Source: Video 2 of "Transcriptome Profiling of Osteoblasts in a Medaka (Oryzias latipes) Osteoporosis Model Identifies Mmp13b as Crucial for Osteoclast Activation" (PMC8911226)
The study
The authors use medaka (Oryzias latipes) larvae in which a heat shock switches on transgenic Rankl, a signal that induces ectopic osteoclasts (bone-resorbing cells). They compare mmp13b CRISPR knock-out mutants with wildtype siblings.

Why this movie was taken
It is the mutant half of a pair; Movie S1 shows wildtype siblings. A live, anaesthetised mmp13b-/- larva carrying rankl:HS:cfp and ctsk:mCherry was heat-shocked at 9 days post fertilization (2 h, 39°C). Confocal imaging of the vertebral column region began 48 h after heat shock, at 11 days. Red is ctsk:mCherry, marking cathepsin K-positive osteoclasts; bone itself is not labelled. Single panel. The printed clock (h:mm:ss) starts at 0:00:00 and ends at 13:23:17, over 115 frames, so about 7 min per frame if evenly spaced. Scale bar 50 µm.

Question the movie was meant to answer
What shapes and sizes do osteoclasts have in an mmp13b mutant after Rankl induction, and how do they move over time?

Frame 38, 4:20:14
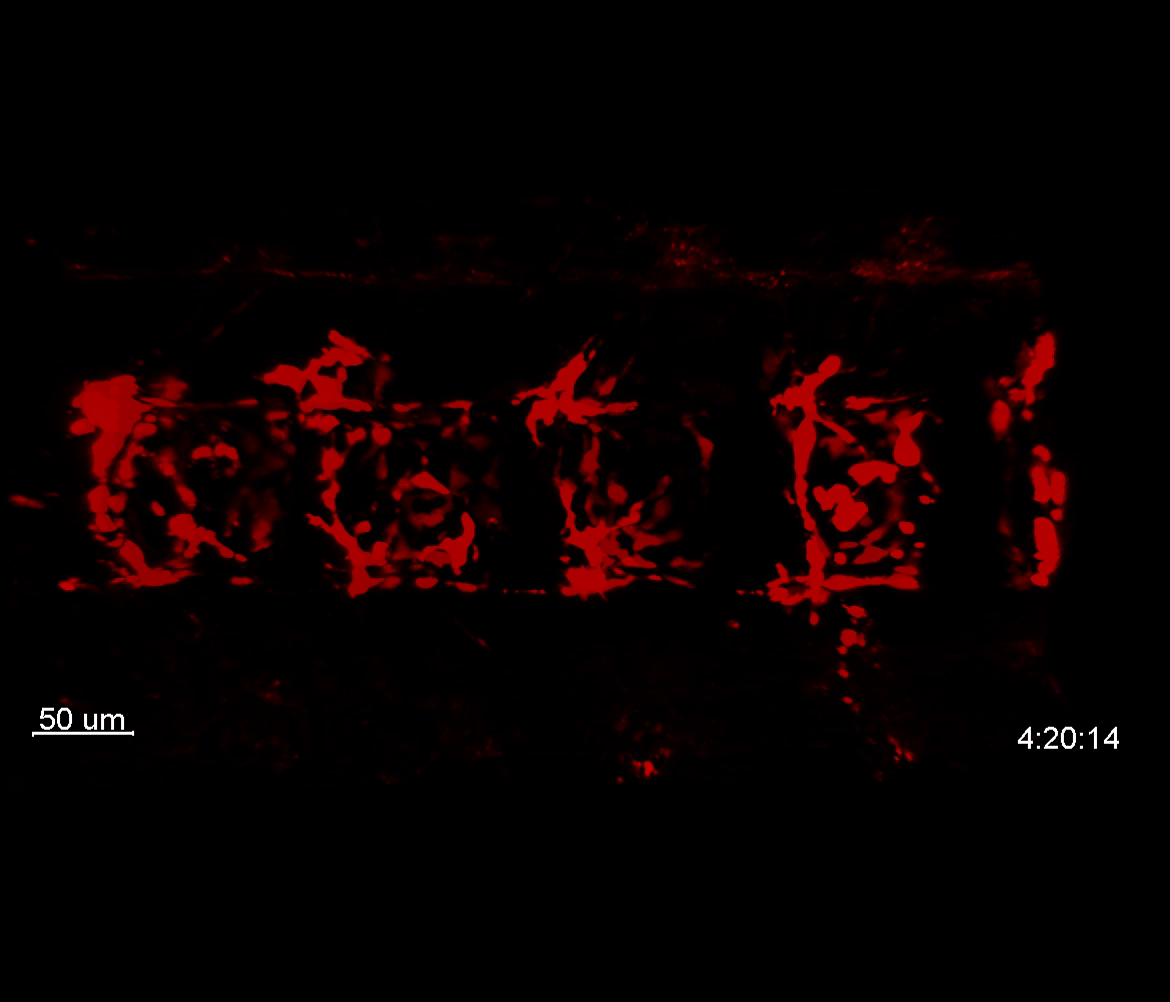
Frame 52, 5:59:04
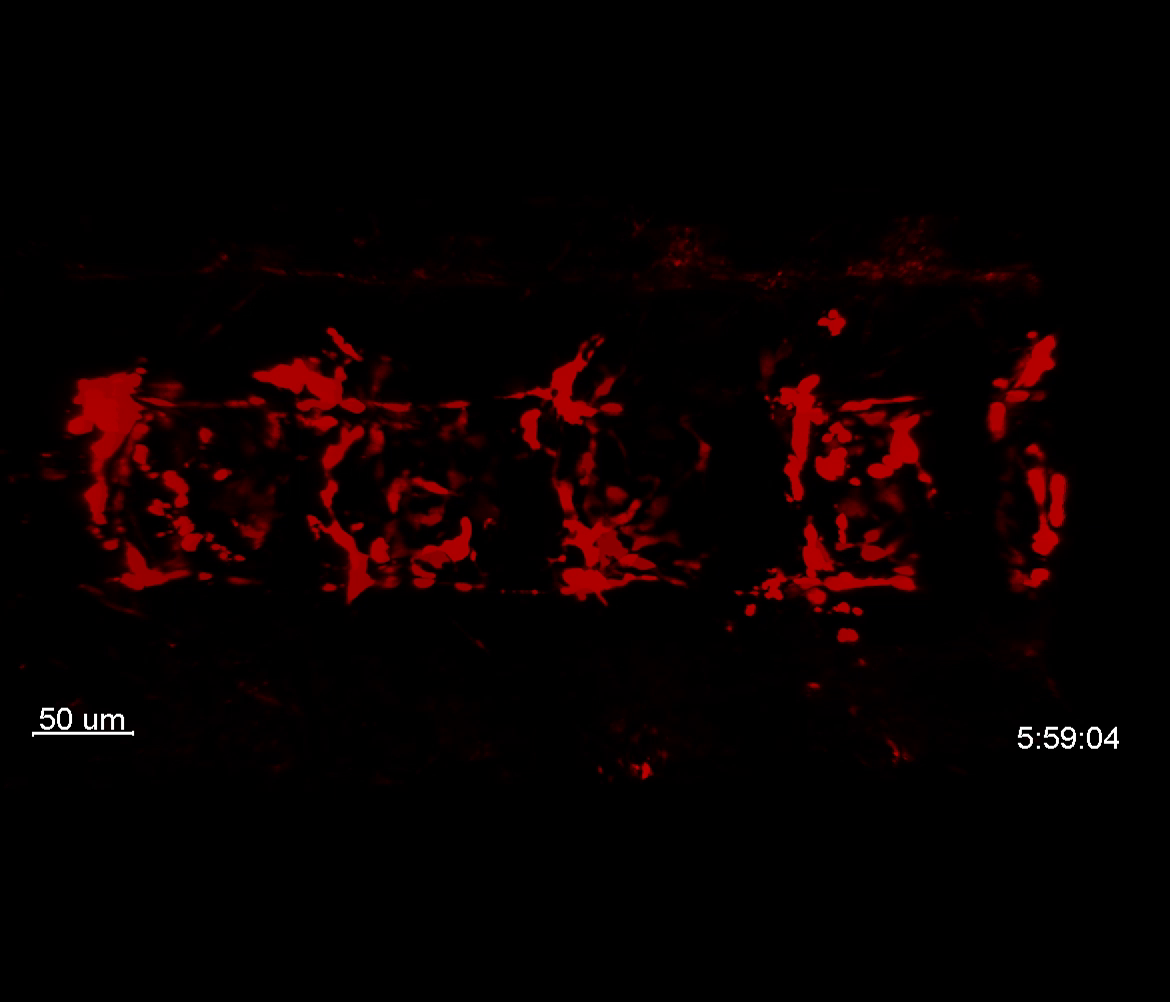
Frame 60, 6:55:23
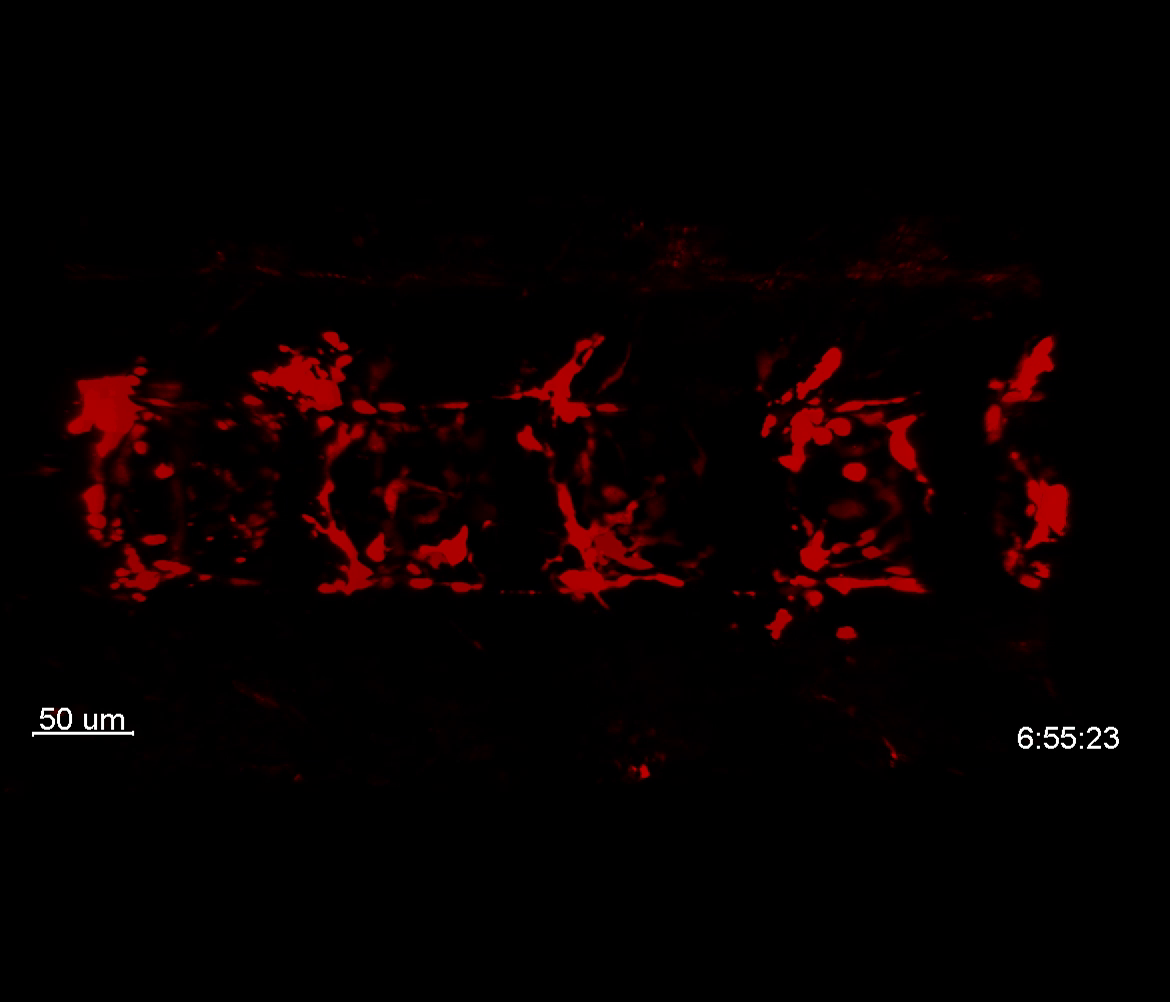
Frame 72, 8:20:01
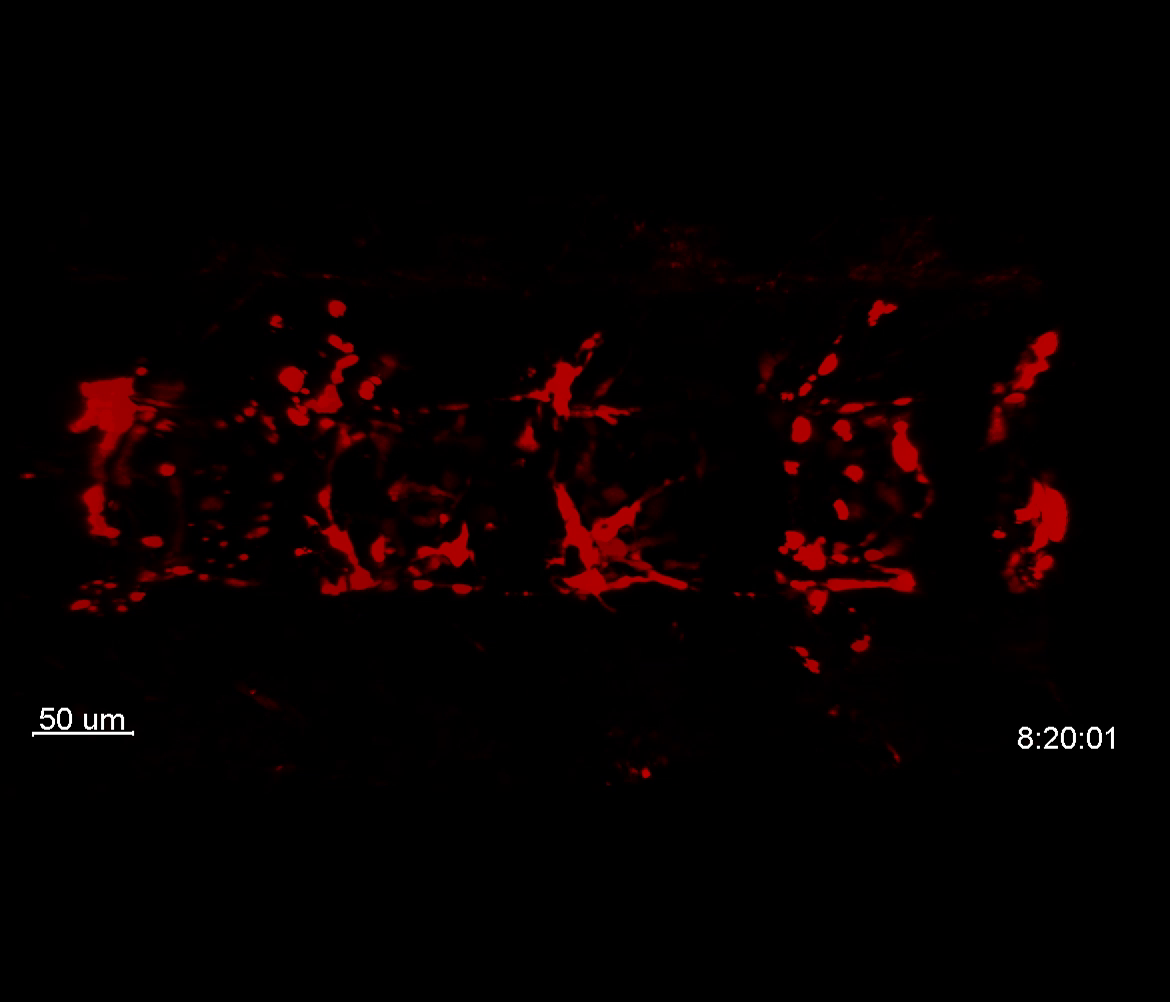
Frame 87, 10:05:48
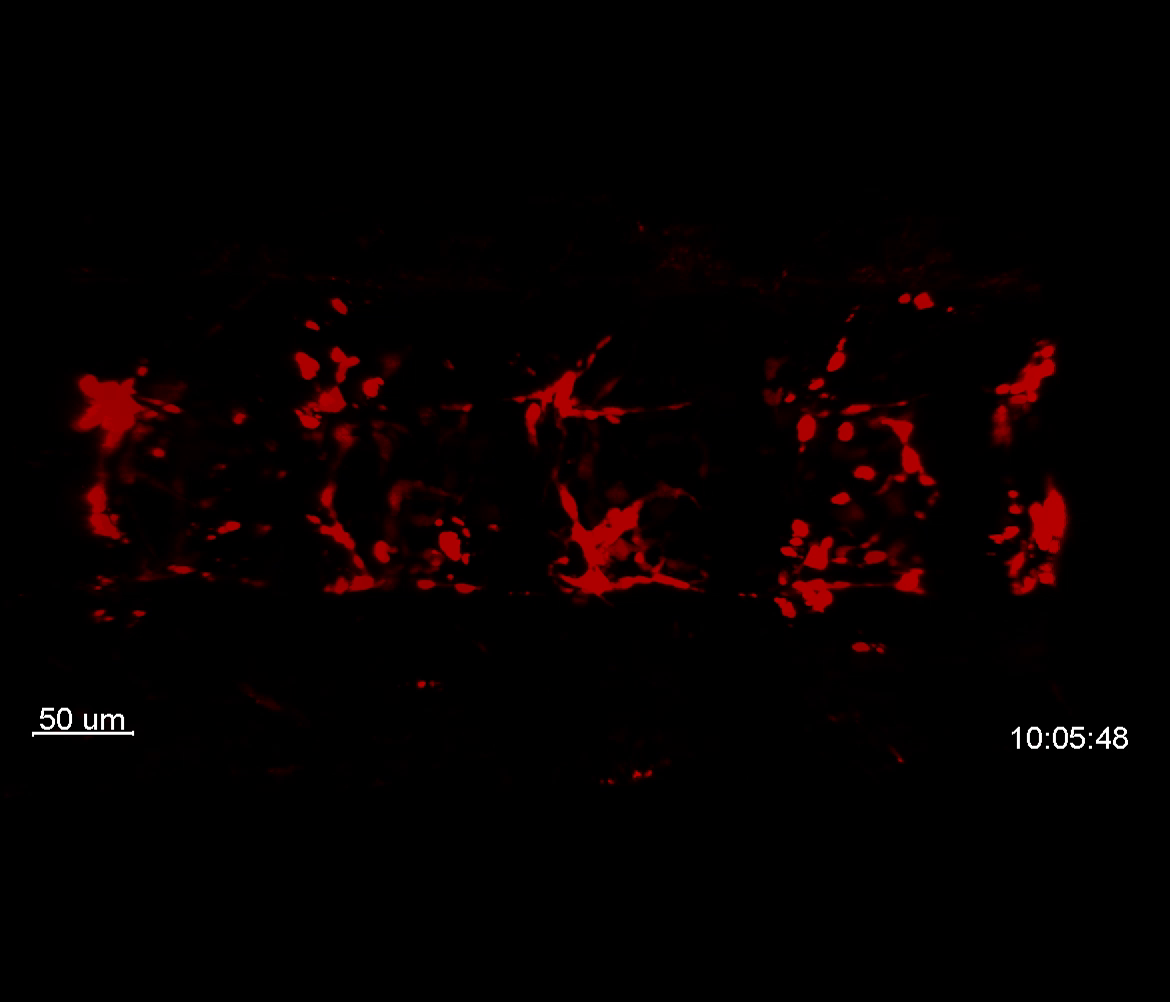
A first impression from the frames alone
Within about three hours the osteoclast population shifts from large masses to small motile bodies. Frames: for the first four hours large cells mostly extend and retract arms. Separate rounded bodies then replace first-vertebra centrum cells (about 5:16-6:27), the dorsal masses of vertebrae 4 and 2 (about 6:27-7:58), and later parts of vertebra 5. The order is not a simple head-to-tail wave, and vertebra 3 is spared. Known: mouse osteoclasts can split into motile osteomorphs, and Rankl-induced medaka osteoclasts can die and be cleared by macrophages. Inference: near-synchrony in several vertebrae suggests a shared trigger, such as waning Rankl, accumulated light exposure, anaesthesia or cell age. Mmp13b loss is possible but cannot be isolated in one larva.

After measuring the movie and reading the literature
Large bone-eating cells fragment into small round bodies
In one living mutant fish larva, large masses of bone-resorbing cells on three of five vertebrae broke into small round bodies over a few hours, probably because the cells were dying, although nothing in the movie marks cell death.

No death, nuclear or macrophage marker was imaged, so the cause of what follows is untested.

Osteoclasts induced by Rankl form large red masses on the arches and centra. In this one mutant larva, masses on three of five vertebrae fall apart by eye. On vertebra 1 the centrum cells become separate bodies at frames 43-57. On vertebra 4 edges bubble from about frame 47 and the dorsal mass splits at frames 59-66. Vertebra 2 follows at frames 61-69. Vertebra 3 keeps branched cells to the end.

Measurement narrows the claim. A lasting halving of object size holds at all three thresholds only on vertebrae 4 (4.8-6.5 h) and 2 (7.6-7.8 h). Vertebra 1 depends on the threshold, and vertebra 5 does not change in the window. Dimming cannot explain vertebra 4, but size alone does not separate vertebra 1 from dimming. Small round bodies were already increasing in the first three hours, and they move only slightly more than earlier small objects. So 'breakup on several vertebrae' stands; 'motile' and 'near-synchronous' do not.

Death and fragmentation is the likeliest reading. Bubbling precedes separation, bodies are 6-8 um, and red area falls 31-40% where breakup occurs against 5-17% elsewhere. The same laboratory showed caspase-3-positive osteoclasts, macrophage engulfment and disappearance by three days in this model. Live fission as in mice is not excluded. Light or anaesthetic alone is not sufficient, since vertebra 3 was spared in the same field, but stress may contribute: the wildtype also loses large objects and blurs after six to seven hours. It shows no round-body breakup while in focus, yet one blurred fish cannot isolate the effect of Mmp13b.

The source paper plots sizes only at 7 h, when this larva is breaking up, and reads the small round objects as immature cells. I tested whether breakup produces that class. It mostly does not: the matching size class did not rise by 7 h, the mutant's largest objects were already half the wildtype's at the start, and wildtype small objects rose in proportion too. Mutant sphericity was also higher from the start. Broader small objects did increase in the mutant, so a partial contribution remains possible.

What is left is a clear but ordinary event: osteoclast loss expected at this stage, seen hour by hour in one mutant, uneven between neighbouring vertebrae.

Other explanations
1. Live fission into osteomorph-like cells, 15%. For: bodies >5 um, some move. Against: bubbling edges, falling red area, slow median motion, no clear refusion in the frames viewed.
2. Imaging or immobilisation stress as main cause, 15% (it may also contribute to the best explanation). For: the wildtype also loses signal and large objects after 6-7 h; the mutant ventral spot dims 13.1 -> 8.9 -> 1.3 at f41, f65, f113. Against: V3 spared. Time since imaging start and since heat shock cannot be separated.
3. Separation of clustered single cells that had never fused, 8%. The merged, clipped red signal cannot exclude it.
4. Fading or threshold artefact, 2% for the event as a whole. Excluded for V4; V1 size change alone is not separable from dimming, so V1 rests on the images.
5. Mmp13b loss as specific cause: not testable with one fish per genotype.

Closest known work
Nearest: PMC7657398 (opened, passages). Same lab and Rankl medaka model; osteoclast death from 35 h, caspase-3, macrophage clearance, loss by 3 days. Left as new: only the hour-by-hour course in one mmp13b mutant, with one vertebra spared.
PMC7938889 (opened, passages): mouse osteoclasts fission into >5 um freely motile osteomorphs, shown not to be death. Here red is lost, edges bubble and motion is slow.
PMC3349023 (opened, passages): cultured osteoclasts split through thin tubes, some parts with apoptotic nuclei, and can refuse.
PMC4770141 (opened, passages): Rankl medaka osteoclasts persist several days, mostly gone by 15 dpf.
PMC7277558 (abstract only): collagenase inhibition increases mouse osteoclast fusion.

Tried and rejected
Cluster 4 as breakup product: specific size class does not rise. Near-synchrony: not supported. V5: not supported in the window. Sham dimming: excludes fading for V4, not for V1 by size alone. Whole-field round-body count: rises early, poor onset marker. Descent by position: V4 only. Motility: slight rise only. Matching Fig 4D to a frame by eye: inconclusive.

